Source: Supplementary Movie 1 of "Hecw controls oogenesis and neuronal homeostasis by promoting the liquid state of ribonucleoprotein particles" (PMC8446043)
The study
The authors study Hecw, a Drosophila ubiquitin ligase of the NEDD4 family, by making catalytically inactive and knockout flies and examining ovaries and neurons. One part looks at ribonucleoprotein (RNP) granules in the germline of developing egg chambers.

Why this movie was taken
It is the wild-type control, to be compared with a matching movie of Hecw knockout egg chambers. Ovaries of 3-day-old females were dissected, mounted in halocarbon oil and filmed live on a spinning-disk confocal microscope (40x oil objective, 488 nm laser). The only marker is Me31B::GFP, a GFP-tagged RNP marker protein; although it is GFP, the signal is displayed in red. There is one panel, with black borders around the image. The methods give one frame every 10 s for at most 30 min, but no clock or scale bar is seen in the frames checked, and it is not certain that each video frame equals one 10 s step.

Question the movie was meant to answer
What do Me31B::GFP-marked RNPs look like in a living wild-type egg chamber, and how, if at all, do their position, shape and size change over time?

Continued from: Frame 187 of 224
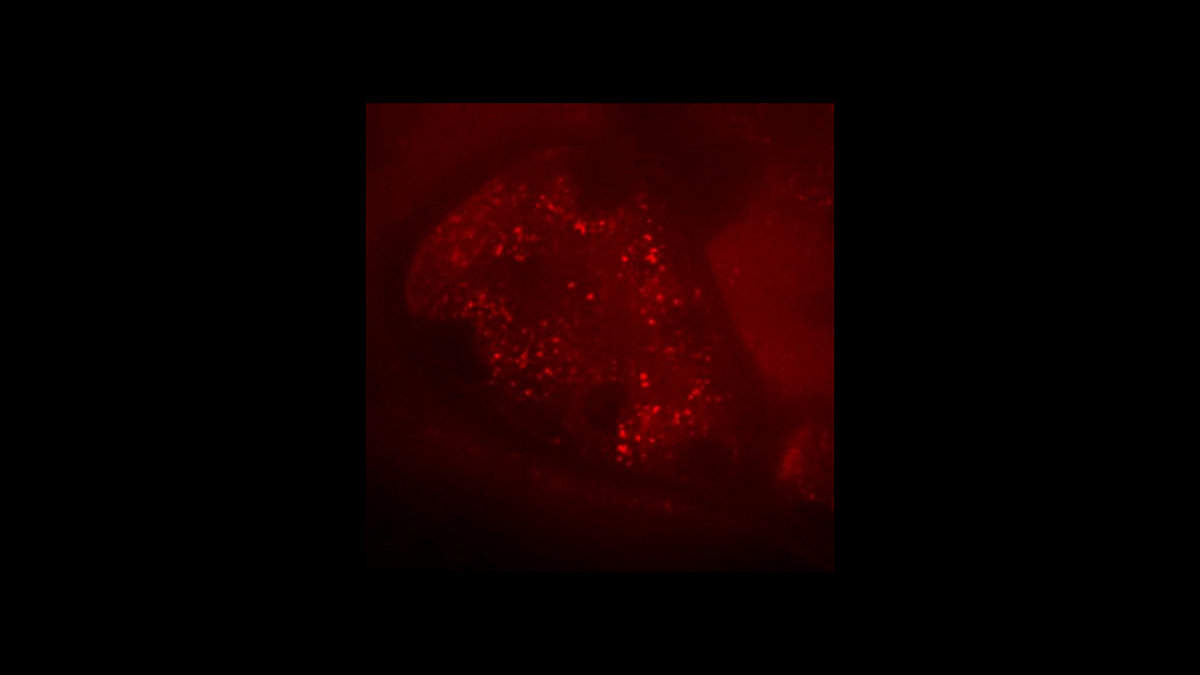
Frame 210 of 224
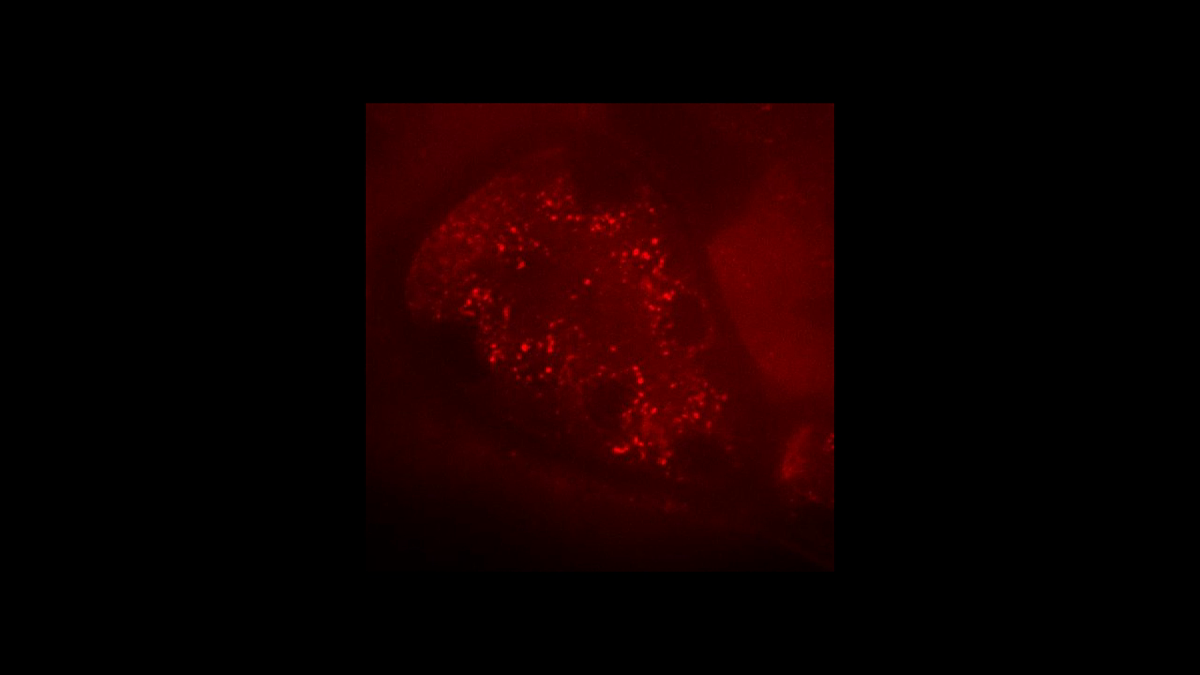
The nurse cells keep most Me31B granules in loose contact at nuclear borders, but one body there lasts. At the lower nucleus's edge, the two bright spots give way to one dominant spot with smaller companions, then to a beaded chain following the nuclear outline. The far-edge clump instead remains one traceable body: it lengthens from a wedge into a curved rod while smaller puncta come and go beside it. Weak contacts fit the chain; the rod points to tighter packing or partial coalescence.

In the sparse central cytoplasm, the pair parts company. One granule blurs, and a bright granule then lies about four granule widths away within two or three frames; this one drifts back and fades out. A motor-driven run would fit, but the blur leaves its identity uncertain. The other stays bright and creeps slowly away from the lower nucleus. Such different fates close together suggest local forces or depth changes rather than uniform flow.

On the side away from the oocyte, granules come to border a newly distinct rounded space, probably another nucleus entering focus. Near the oocyte, some granules end fewer and brighter, and one elongates, hinting at local clustering. Oocyte puncta remain fine, without visible granule entry.

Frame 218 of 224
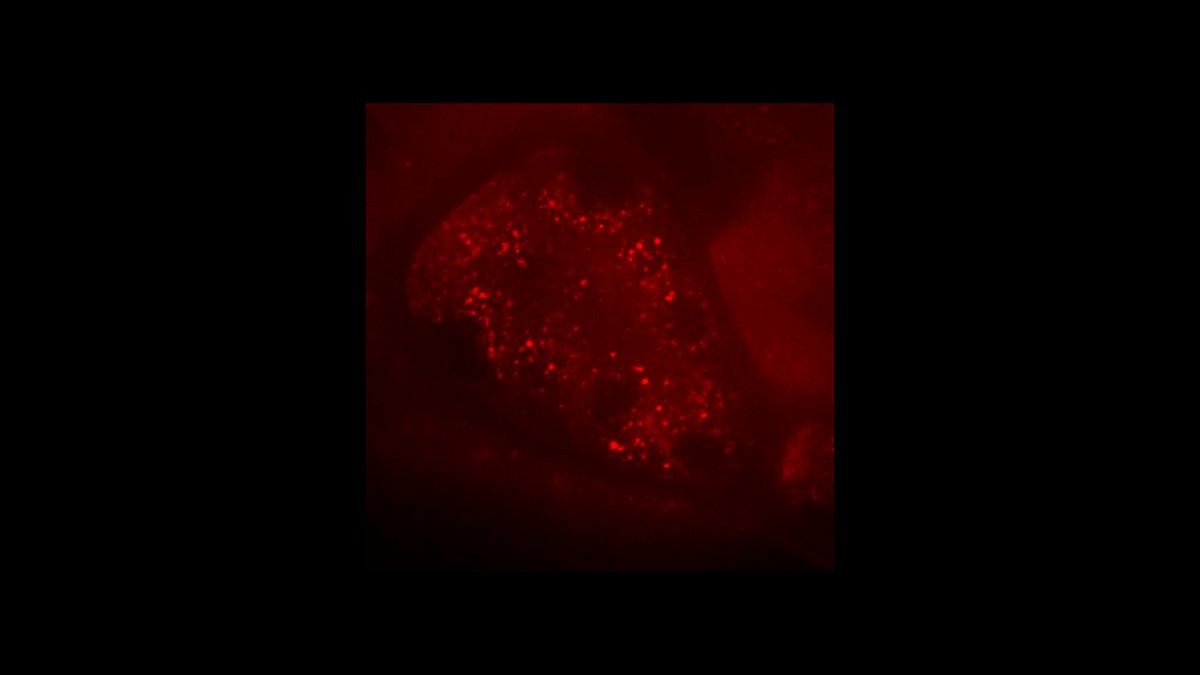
The nurse cells let one elongated Me31B body shorten while dispersing nearby chains. On the lower nucleus's far edge, a curved rod keeps its shape at first, then becomes a compact bright spot with a short tail. This could be a liquid-like body rounding up, or joined granules packing together or tilting in depth. The beaded chain along that nucleus meanwhile thins into scattered puncta, but two neighbouring granules at its upper corner stay bright and separate; one ends elongated. Persistent proximity therefore still does not require merging.

In the sparse central cytoplasm, the surviving granule barely moves, while a fainter one shifts slightly toward the lower nucleus and brightens. These differing motions again favour local forces over a shared flow.

Beside the small nucleus, a crowded row becomes a few granules dominated by one bright body, perhaps by local clustering, although both nuclei blur and a focus shift could remove neighbours. Oocyte puncta become somewhat more distinct, without visible granule entry.

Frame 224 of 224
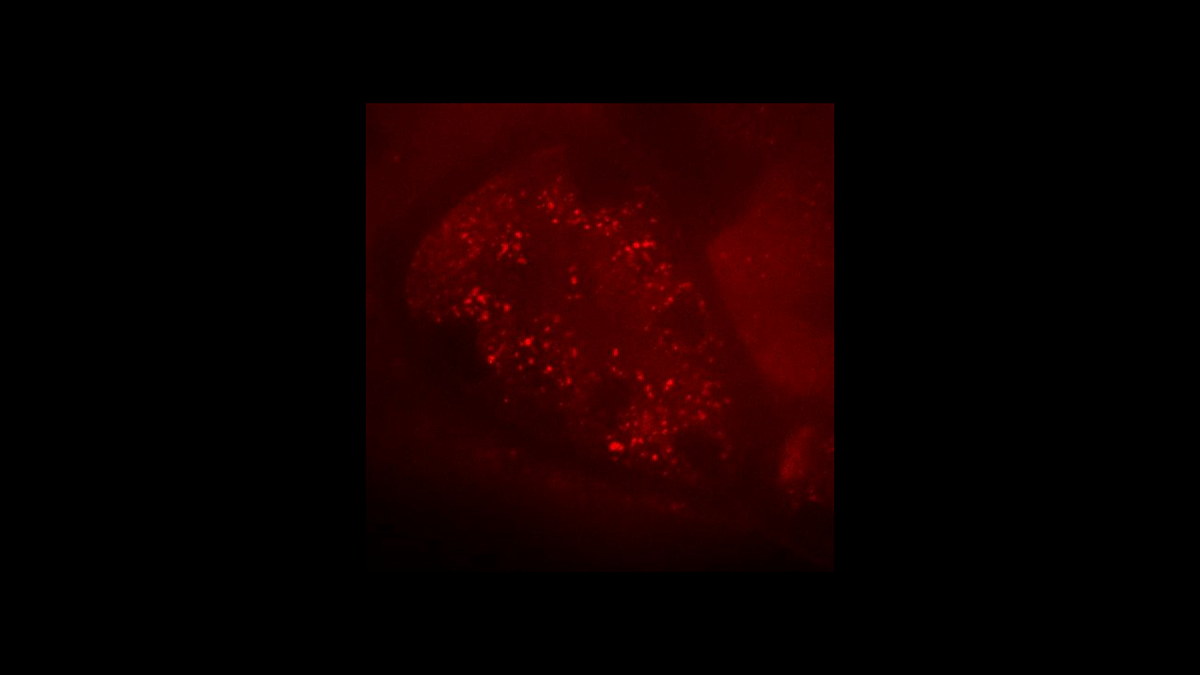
The nurse cells end the movie still trading compact Me31B bodies for loose chains. Beside the small nucleus, the dominant bright body holds for most of the interval, then gives way to an oblique row of smaller granules at the nuclear edge, while the group above it draws from scattered spots into a short, nearly continuous line. At the lower nucleus's far edge, the spot with a tail instead persists and rounds into a plumper body, which favours liquid-like compaction or tight packing over mere tilting.

Near the oocyte, a beaded chain bordering the granule-poor space vanishes in one step as the lower nucleus sharpens, so a focus shift probably contributes. In the sparse central cytoplasm, one granule creeps toward the oocyte while another barely moves, again arguing against uniform flow.

Across the movie, this wild-type germline shows mobile, mostly reversibly clustering granules. They do not become fewer or clearly wider, but the brightest gain about twofold over an almost unchanged diffuse pool, so Me31B slowly concentrates in them. Whether Hecw limits further growth requires the knockout comparison; entry into the oocyte was never visible.

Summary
Nurse cells package maternal mRNAs into RNPs and, from other work, supply them to the oocyte through ring canals. Here, Me31B occupies a diffuse cytoplasmic pool and many granules, often beside presumed nuclei. That regional layout persists from frame 1 to 224, while granules within it rearrange: in a nurse-cell patch the granule pattern loses more than half its similarity within about five frames, usually faster than in the oocyte. Perinuclear clusters form, string into chains and come apart (frames 22–90, 146–224), so most contacts look weak and reversible. Movement is uneven: some granules stay nearly still for tens of frames (40–122), while a central pair approaches without merging (174–187), then separates (187–210). The oocyte gathers a bright rod and loses it (97–116), then forms streaks (130–164). Granules do not become fewer or clearly wider, but the brightest gain about twofold over a steady diffuse pool, rising throughout the movie. Focus changes may contribute. At 10 s per frame, 224 frames would exceed the stated 30 min, so I give frame numbers only.

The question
The movie answers partly. Wild-type Me31B RNPs are mostly small, separate puncta, with short-lived rods, chains and clusters. Position changes clearly: neighbouring granules move differently or stay still (frames 174–218). Shape changes too, as clusters become chains and rods become compact bodies (12–25, 137–142, 214–224). Number and apparent width stay roughly constant (about 250 detected granules at both ends), while brightness rises in every nurse-cell region sampled. One focal plane, drift, blur and missing scale prevent proof of fusion, splitting or true growth. Entry into the oocyte is not visible. In the companion knockout movie, granules also brighten, but there they fall in number by more than a third and widen by about a third. This is consistent with Hecw limiting coarsening, though it is one movie of each genotype.

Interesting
1. Nurse-cell granules brighten about twofold without becoming fewer or wider. This could be slow enrichment of Me31B, possibly a response to dissection and oil rather than normal development; the knockout brightens too, so it does not need Hecw's absence. Confidence is moderate for the brightening, low for the cause. Timed z-stacks, compared with chambers fixed immediately and chambers incubated without illumination, would test it.

2. Granules often touch without lasting fusion, yet one body at the lower nucleus's far edge appears within a few frames (182–185), stays traceable to the end and rounds from rod to plump body (214–224). A companion wild-type movie shows two granules touching and becoming one brighter spot, so some contacts probably do merge. Granules may differ in fluidity or surface composition. I am fairly confident that most contacts are reversible, less so that material differs. Fast volumetric tracking, photobleaching recovery within granules and super-resolution imaging would help.

3. Oocyte Me31B gathers into a rod parallel to the long axis that stretches and disperses (97–116), then forms streaks in the same direction (130–164). Cortical cytoskeleton or streaming might align oocyte RNPs, and the two compartments may set condensation differently. Confidence is low because focus shifts. Imaging Me31B with microtubule and actin markers, before and after acute depolymerisation, would test this.

